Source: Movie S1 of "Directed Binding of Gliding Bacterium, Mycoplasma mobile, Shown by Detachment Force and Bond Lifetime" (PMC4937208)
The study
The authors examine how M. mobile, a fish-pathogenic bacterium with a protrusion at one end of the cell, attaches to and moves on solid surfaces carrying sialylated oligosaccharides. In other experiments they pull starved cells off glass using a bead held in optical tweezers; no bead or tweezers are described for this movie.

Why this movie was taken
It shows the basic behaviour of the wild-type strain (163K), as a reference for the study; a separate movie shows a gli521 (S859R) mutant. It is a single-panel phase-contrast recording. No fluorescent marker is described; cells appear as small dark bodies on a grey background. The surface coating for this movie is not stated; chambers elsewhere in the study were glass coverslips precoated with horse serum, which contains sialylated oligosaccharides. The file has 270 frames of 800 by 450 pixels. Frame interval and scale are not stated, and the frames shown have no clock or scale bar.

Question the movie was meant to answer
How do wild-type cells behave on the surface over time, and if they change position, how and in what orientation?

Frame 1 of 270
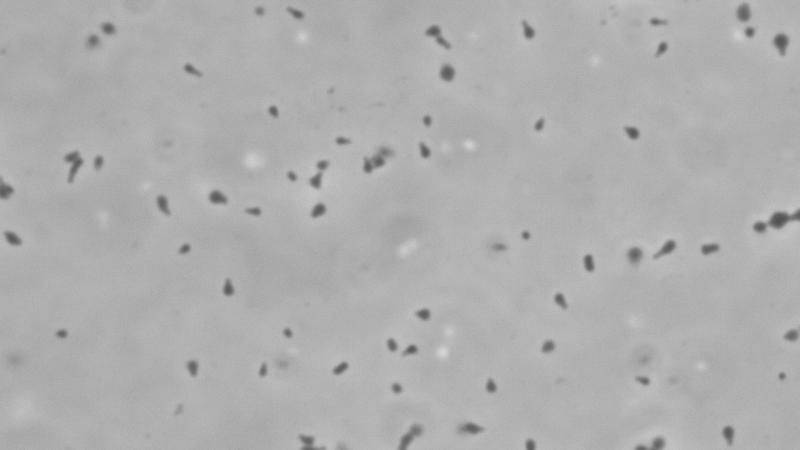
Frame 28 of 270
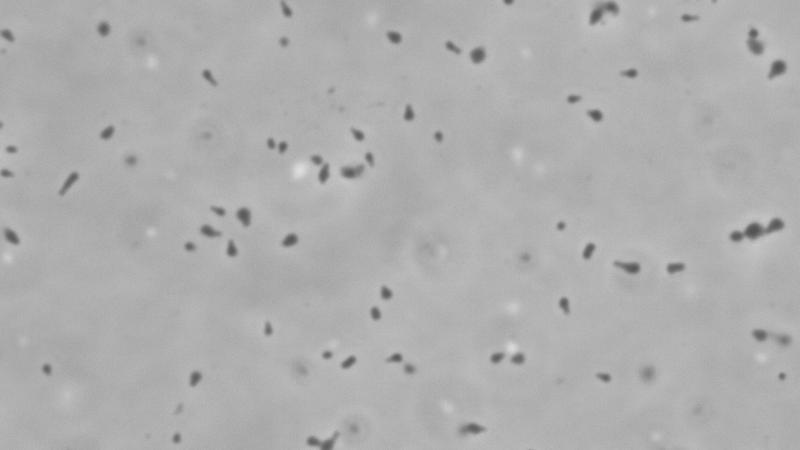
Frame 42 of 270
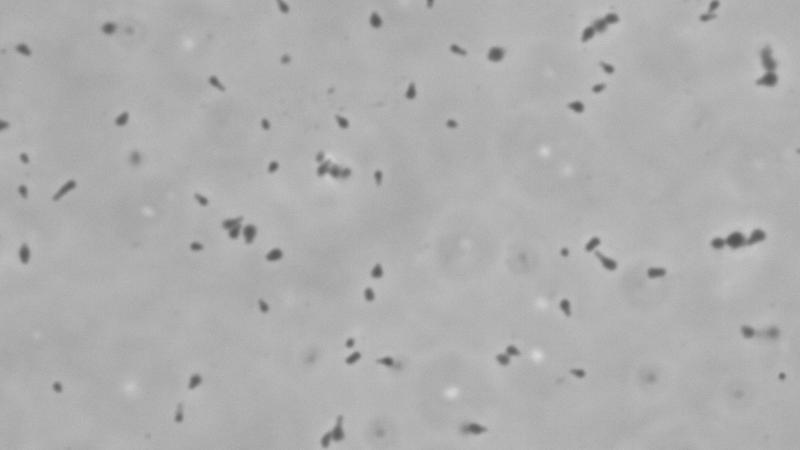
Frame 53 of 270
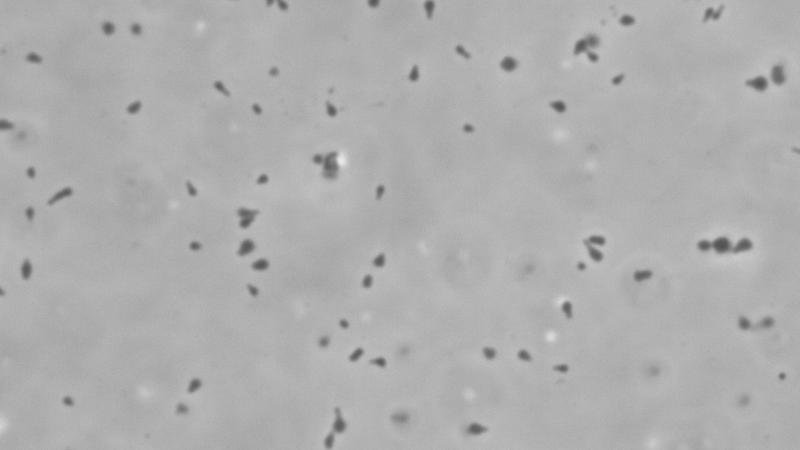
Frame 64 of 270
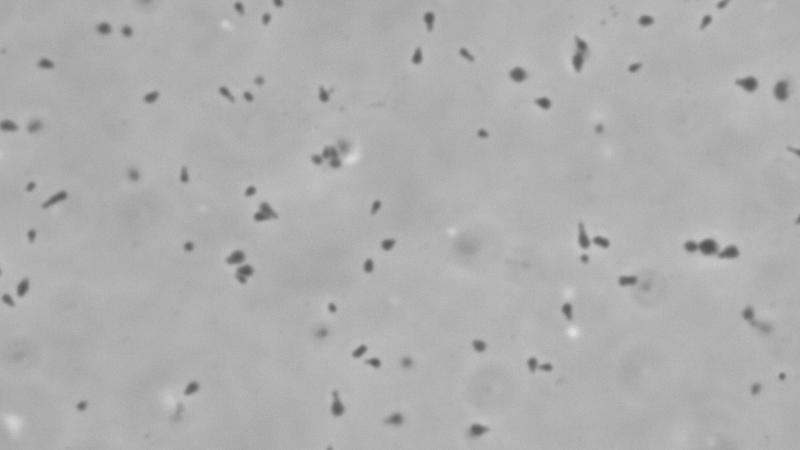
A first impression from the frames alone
A large, nearly round wild-type cell glides in a smooth clockwise orbit for about one and a half turns. Frames: the cell heads up and right at first, then right (about frame 45), down (about 75), left (about 123), up (about 190), right again (about 233) and down again (about 268). It ends within a few body widths of its start. By eye one turn takes about 190 frames, and its pace is close to a typical glider's. It keeps circling before, during and after its contact with the small flask (frames 74-104), so the contact does not cause the circling. The notes treated it as an obstacle. It is an active glider, so part of the flask's apparent swing around it comes from its own motion. Inference: its pulling axis has a fixed offset, either from tilted strokes or from an asymmetric placement of legs. Its round outline hides a polarity that the track reveals.

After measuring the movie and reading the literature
Round Mycoplasma cell circles; circling is ordinary here
One large, nearly round gliding bacterium loops clockwise about 1.4 times with its body locked to its heading, but 9 of 33 other long tracks in the same movie also turn through more than half a circle, and curved gliding of this species is already in print.

Untested first: nothing in this movie shows where the legs sit, so the proposed causes, tilted strokes or off-centre legs, stay open. No random-turning simulation was run.

Mycoplasma mobile glides by hundreds of surface legs near one pole. The first reader noticed that one large, nearly round wild-type cell, treated earlier as an obstacle, seems to orbit clockwise.

It does. One cell, tracked in all 270 frames without a jump, turned 491 degrees clockwise as displayed, 1.36 turns, at 1.29 px per frame, near the pace of other moving cells. Frames are not spliced and debris does not drift. The orbit is less tidy than described: radius falls from about 57 to 24 px and turning pauses twice.

Contact with the small flask does not cause it. Turning is 1.46 degrees per frame before and 1.36 after, and contact-free frames supply 320 degrees. Contact still slows the cell and adds about 29 degrees.

The cell's faint long axis (ratio 1.15) stays about 41 degrees left of its heading (R 0.95; shifted null at most 0.80), so the body turns with the track. A leading taper, seen in 96% of 50 flasks, is essentially absent. An off-axis pull is a fair inference for this cell only.

It is not special in kind. Without it, 9 of 33 long wild-type tracks turn through more than 180 degrees and 5 of 33 curve as strongly, though only 1 of 33 completes a turn. Several results count against a simple story: 2 of those 5 go counterclockwise, only 6 of 14 other near-round tracks go clockwise, the clockwise excess reaches p=0.09 in one snapshot, and axis offset predicts turning in large elongated wild-type tracks and mutant flasks but not clearly in wild-type flasks. In the mutant movie 9 of 61 long tracks turn more than 180 degrees.

The source paper gives Movie S1 one line, and Figs 1 and 5 show straight gliding; Fig. S1 is force data. The nearest paper opened cites a leftward change of about 8.5 degrees per micrometre and offers particle motion or a chain tilt as the cause; another describes tilted strokes. The primary study could not be opened. With an inferred scale the median here is about 6-7 degrees per micrometre; the sign cannot be compared.

Verdict: observation confirmed in one cell, mechanism partly supported, a strong example of a known behaviour. The oblique axis is the only new detail and is poorly supported.

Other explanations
1. Contact with the flask causes the circling: ~5%. For: adds ~29 deg and slows the cell. Against: 320 of 491 deg come from contact-free frames.
2. Identity swap, drift or splice: <2%. Against: checks.
3. Persistent random turning that stayed one-sided: ~15%. For: radius varies 24-57 px, two pauses, both senses occur in the field, 8 of 14 other near-round tracks go counterclockwise. Against: 96-98% of frames turn one way, body-heading lock. No formal random-turning simulation was run.
4. Passive pivot on a tether, as in rotating ghosts (PMC6068192): ~3%. Against: travels a loop of ~45 px radius at normal speed.
Refinement of the main explanation, not a separate rival: a dividing or paired cell pulling unequally, ~15%. For: area 207-210 px against 113-116 and an oblique axis. Against: no visible constriction.
Axis offset versus turning: 14 large elongated WT tracks without the target, rho 0.71, p=0.005; mutant flasks rho 0.37, n=67; but WT flasks only 0.18, p=0.18. Part may be geometry, since a front-pulled centroid trails inside the turn. The target has the opposite sign to this trend.

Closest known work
Nearest opened: PMC8262943 (passages). It cites earlier work for a leftward directional change of ~8.5 deg per um and offers rightward particle motion or a ~4.6 deg chain tilt as the cause. Same: steady curved gliding put down to an axis offset. Differs: AFM of immobilized cells, no round cell followed.
PMC6935860 (opened, passages): strokes slightly tilted from the cell axis. Differs: no round-cell trajectories in the passages read.
PMC6068192 (opened, first part): permeabilized ghosts rotate about a fixed pivot, 56% clockwise. Differs: not a travelling orbit.
PMC4937208 (source): same movie, no curvature analysis found.
PMC4751797 (Morio, Kasai, Miyata 2016, 'Gliding direction of Mycoplasma mobile'): the primary study, not in the open collection, so whether it already shows round cells or full loops is unchecked.
Left as new: one round cell's full loop with its faint axis locked ~41 deg off the heading.

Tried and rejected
'Size or roundness makes it circle': curvature unrelated to area and other near-round tracks turn both ways, 6 of 14 clockwise. 'A taper marks the leading edge': skew 0.03 against 0.156 in flasks. 'A smooth single circle': 12 px rms and a tightening loop. 'Contact has no effect': ~29 deg added and slowing. Earlier counts included two fragments of the target itself; they were recounted without it. Both fragments give the same axis offset, -42 and -38 deg. Not run: a random-turning simulation; comparison with the published leftward sense (handedness unknown); machinery labelling (no such images).

